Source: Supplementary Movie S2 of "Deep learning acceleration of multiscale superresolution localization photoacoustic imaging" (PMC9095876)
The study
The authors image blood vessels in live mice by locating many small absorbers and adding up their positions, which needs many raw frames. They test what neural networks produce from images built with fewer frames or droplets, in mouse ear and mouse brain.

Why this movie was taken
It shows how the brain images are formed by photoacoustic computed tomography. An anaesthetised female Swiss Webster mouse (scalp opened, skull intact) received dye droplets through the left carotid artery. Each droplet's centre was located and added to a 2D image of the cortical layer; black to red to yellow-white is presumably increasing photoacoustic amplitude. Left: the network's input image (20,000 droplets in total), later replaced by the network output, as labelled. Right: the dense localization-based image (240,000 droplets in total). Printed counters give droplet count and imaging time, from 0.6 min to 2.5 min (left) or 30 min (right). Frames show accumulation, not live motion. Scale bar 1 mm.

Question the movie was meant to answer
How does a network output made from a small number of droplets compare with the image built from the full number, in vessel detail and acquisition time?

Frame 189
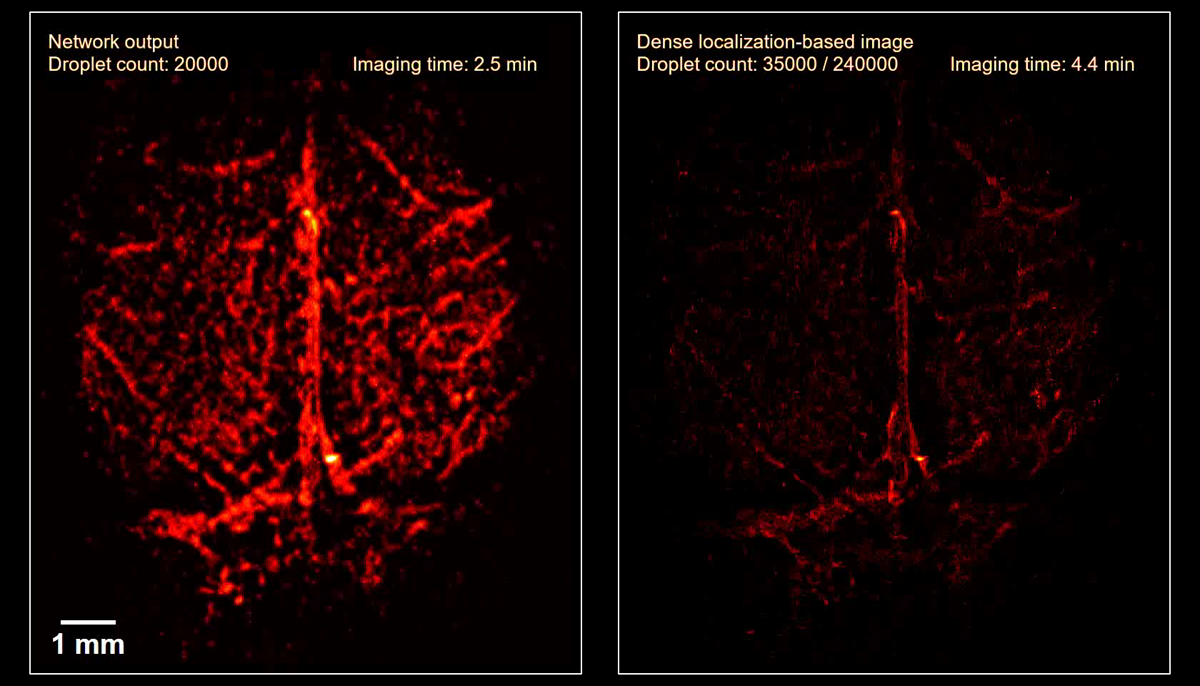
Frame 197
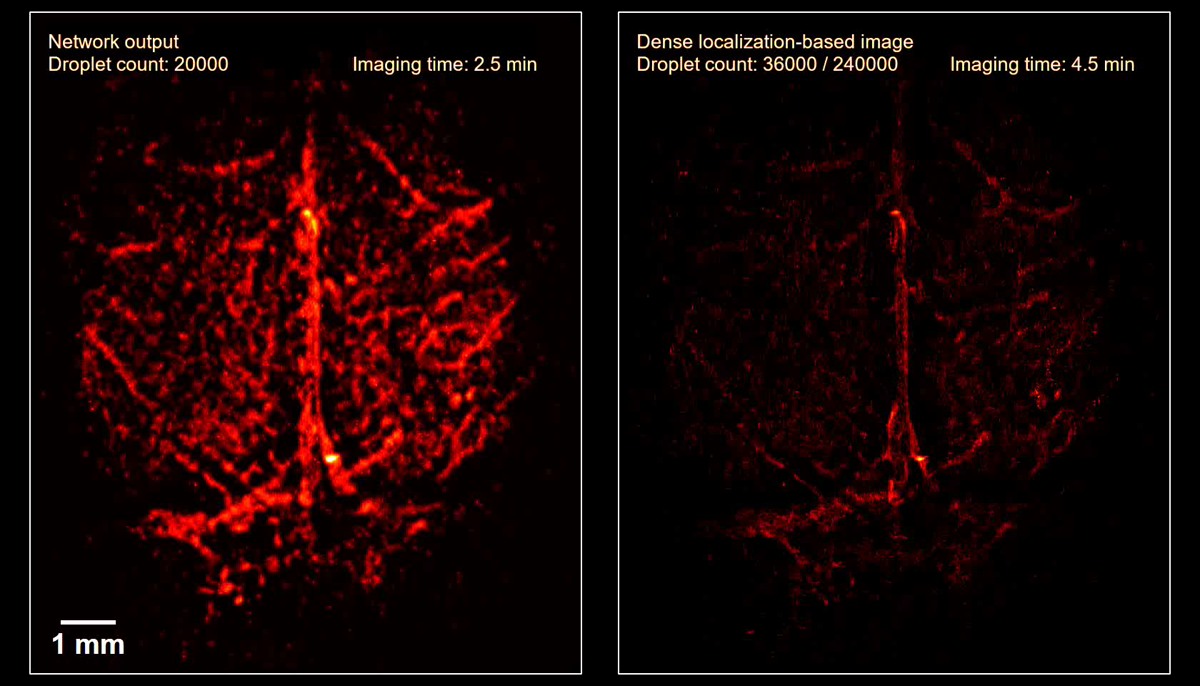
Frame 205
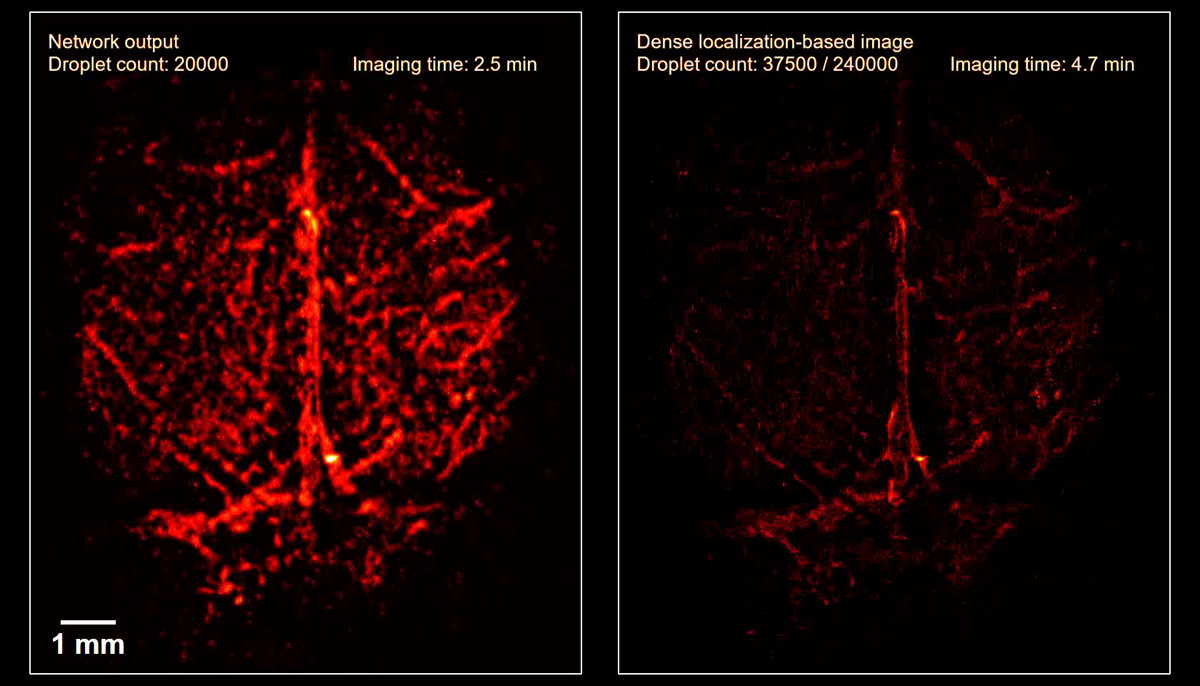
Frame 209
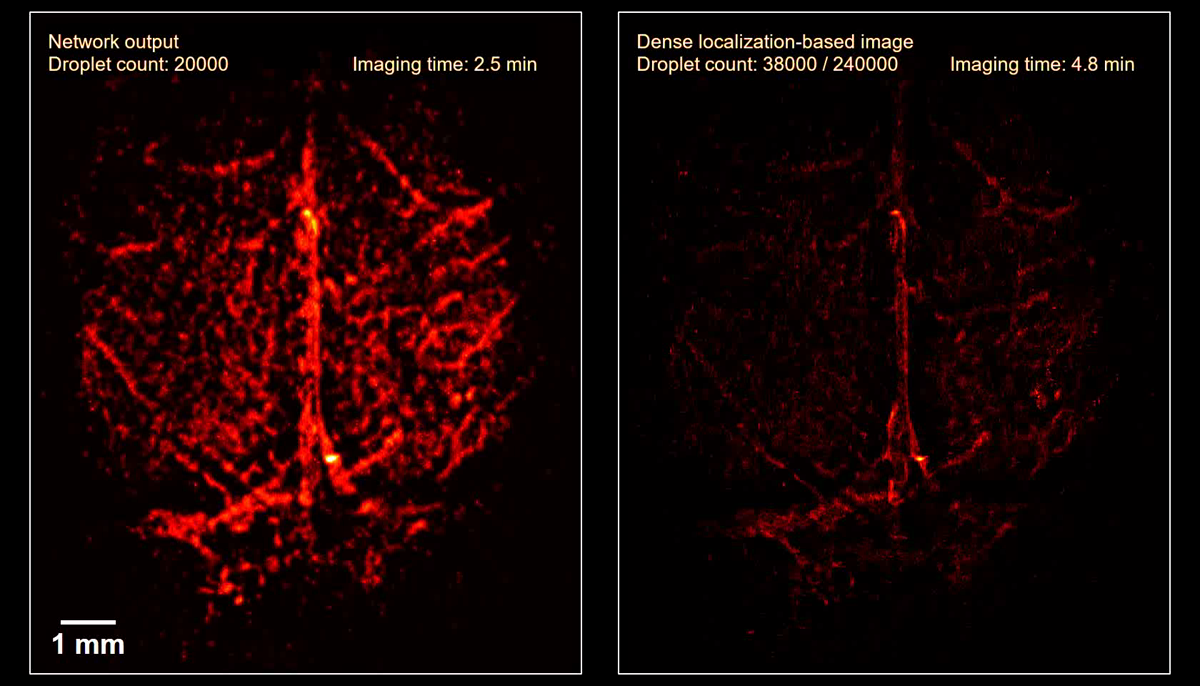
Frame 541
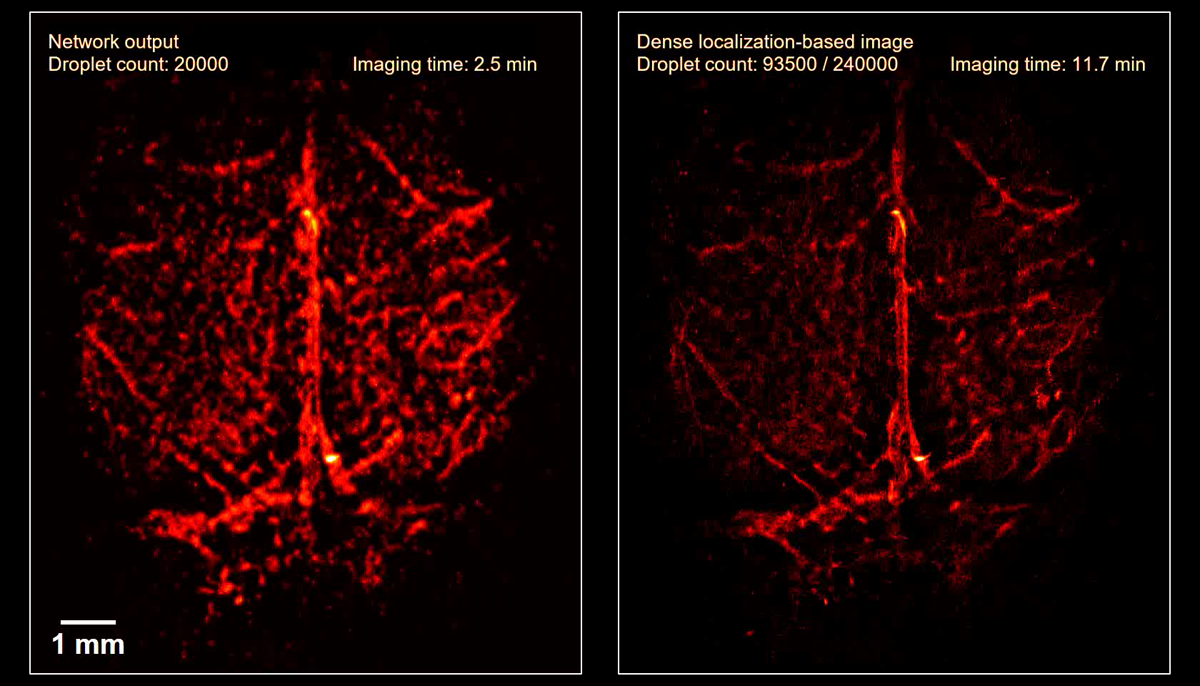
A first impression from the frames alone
The apparently noisy mesh predicts where later droplets land. Seen and measured in earlier notes: nearly 80% of mesh ridges lie on the 30% of nearby cortex that gained most from droplets the network never received, against about 30% when shifted. This prediction was better than that of a separate displayed sample of nearly 60,000 droplets. Inference: sparse droplet positions in small-vessel territory carry more usable information than the displayed input suggests, perhaps because droplets repeatedly use a few preferred penetrating or capillary routes. Alternatives: the network learned from data of the same brain, or it used faint input values hidden by the display. The mesh should therefore be treated neither as pure hallucination nor as proven connections.

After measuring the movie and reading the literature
The network was not fed the displayed droplets
In this one movie of one mouse brain, the network's speckled mesh does match where later droplets land, but most likely because the network was given droplets drawn from the whole half-hour scan and not the first 2.5 minutes that the movie shows as its input.

Limits first. This is one movie of one brain. The network could not be run, the raw droplets are not available, and the paper's own input image could be compared only by eye.

The mesh between the larger cortical vessels is not random speckle. It coincides with places that brighten between 20,000 and 240,000 droplets: r=0.71, about zero when shifted, 0.40 for the best smoothing of the displayed input. Ridge hits agree: 48%, against 25-26% for smoothed input and 17.5% shifted. The dense panel is rescaled as it grows; correcting this narrows the gap to 0.73 against 0.51 and removes the claimed superiority over 60,000 separate droplets.

The interpretation fails on its premise that the network received only the displayed early droplets. A network that works from an image should keep that image's accidents. I trained a simple denoiser on one hemisphere and ran it on the other from the same first 20,000 droplets: with the dense image held fixed, it shares 0.72-0.77 with its input. The movie's network shares 0.04-0.11, and the first block leaves no more trace than the other eleven. In the ear movie the network does keep the trace, 0.53-0.75. None of 10 spots bright only in the displayed input is bright in the output; all 7 spots bright in the dense image but dim in that input are.

The likely reason is in the paper. Methods say sparse images are made from randomly selected droplets. Figure 4 shows a 20,000-droplet input that is visibly not the movie's, beside what looks like the same network output (compare 25, 32). I infer that the output came from a random draw over the half hour, including about one in twelve of the 'later' droplets. In a somewhat generous simulation, smoothing such a draw matches the network's score (0.70-0.75; 49-56% hits). Against this, interleaved samples cut from the compressed movie did no better than contiguous ones.

Training on the same brain may contribute. Test images vary by only 0.02-0.21 dB in input PSNR, and I found no split by animal. Memory alone would not explain why Figure 4's input already contains vessels missing from the movie's.

The finding is therefore a presentation artefact. What remains useful is narrow: the first block of droplets is unlike later ones (r=0.23-0.65), so Movie S2 does not show that the first 2.5 minutes would yield this network image. Running the network on the first 20,000 droplets would settle it.

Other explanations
1. Training on the same brain (memory). As sole cause about 5%; as a contributor about 50%. For: only ~500 PACT pairs made by random resampling, no split by animal in passages read; 200 test images have input PSNR SD of only 0.02-0.21 dB, against about 2.3 dB for the ear, suggesting resamples of one or very few dense images. A one-image simulation gives even less, 0.002-0.010 dB, so the match is qualitative. Equal imprint of all 12 blocks is also what memory predicts. Against as sole cause: Fig. 4's own sparse input already holds branches absent from the movie input.

2. Faint input values hidden by the display. Below 3%. Cannot explain why 10 of 10 input-only bright spots fail to be bright in the output.

3. Capillary routes inferred from the sparse early droplets (first reader). About 2%. Later blocks do share stable structure (block-to-block r about 0.4), but a learned cross-hemisphere denoiser fed the first 20k reaches only 0.47, network 0.73. That denoiser is simpler than a U-Net, so its ceiling is a lower bound.

4. Chance or misregistration. Excluded: shifted controls near zero; best match at zero offset.

5. Display rescaling creating false gain. Real but insufficient; it does explain the claimed win over 60k droplets.

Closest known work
Nearest: PMC9095876 (source, opened). Same images, random selection and agreement with the dense image are there. Left as new: only the note that Movie S2's displayed input is not what produced its output, so the movie's 'prediction' is not of unseen droplets.

PMC6445830 (opened, passages): original droplet PACT, about 220,000 droplets in mouse cortex; same technique, no network.

PMC9060447 (opened, passages): 'Implicit data crimes', optimism when networks are tested on retrospectively subsampled processed data; same broad class of pitfall, MRI, different mechanism.

PMC6385220 (opened, passages): ultrasound localization needs long acquisition for small vessels because microbubbles rarely pass; same sampling limit, no network.

PMC8604922 (search result only): data leakage in brain MRI classification; bears on the same-brain rival.

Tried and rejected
Rescalings: display gammas 1.0-1.8, proportional and minimum-ratio. Network versus held-out stayed 0.71-0.73 in the three versions where it was computed. The minimum-ratio version gave implausible block sizes and was dropped.

Results against my reading: (a) interleaved samples no better than contiguous; (b) smoothed first-20k versus held-out rises from 0.40 to 0.51 after rescaling, so early droplets do carry real information; (c) with gamma 1.0 the first block had the largest idiosyncratic link to the network (partial 0.21, others 0.085-0.185), which by itself would favour the displayed input; it falls to 0.073 at gamma 1.8 (others 0.054-0.151), and with dense held fixed the block is not special (0.078, others 0.076-0.132); (d) much of the apparent decay of similarity with time was display compression: after rescaling, later blocks show almost none, only the first block stays apart; (e) simulated PSNR spread is below the reported spread.

The first shifted-ridge control was miscoded and replaced. No retraining was possible (no torch, no raw data).

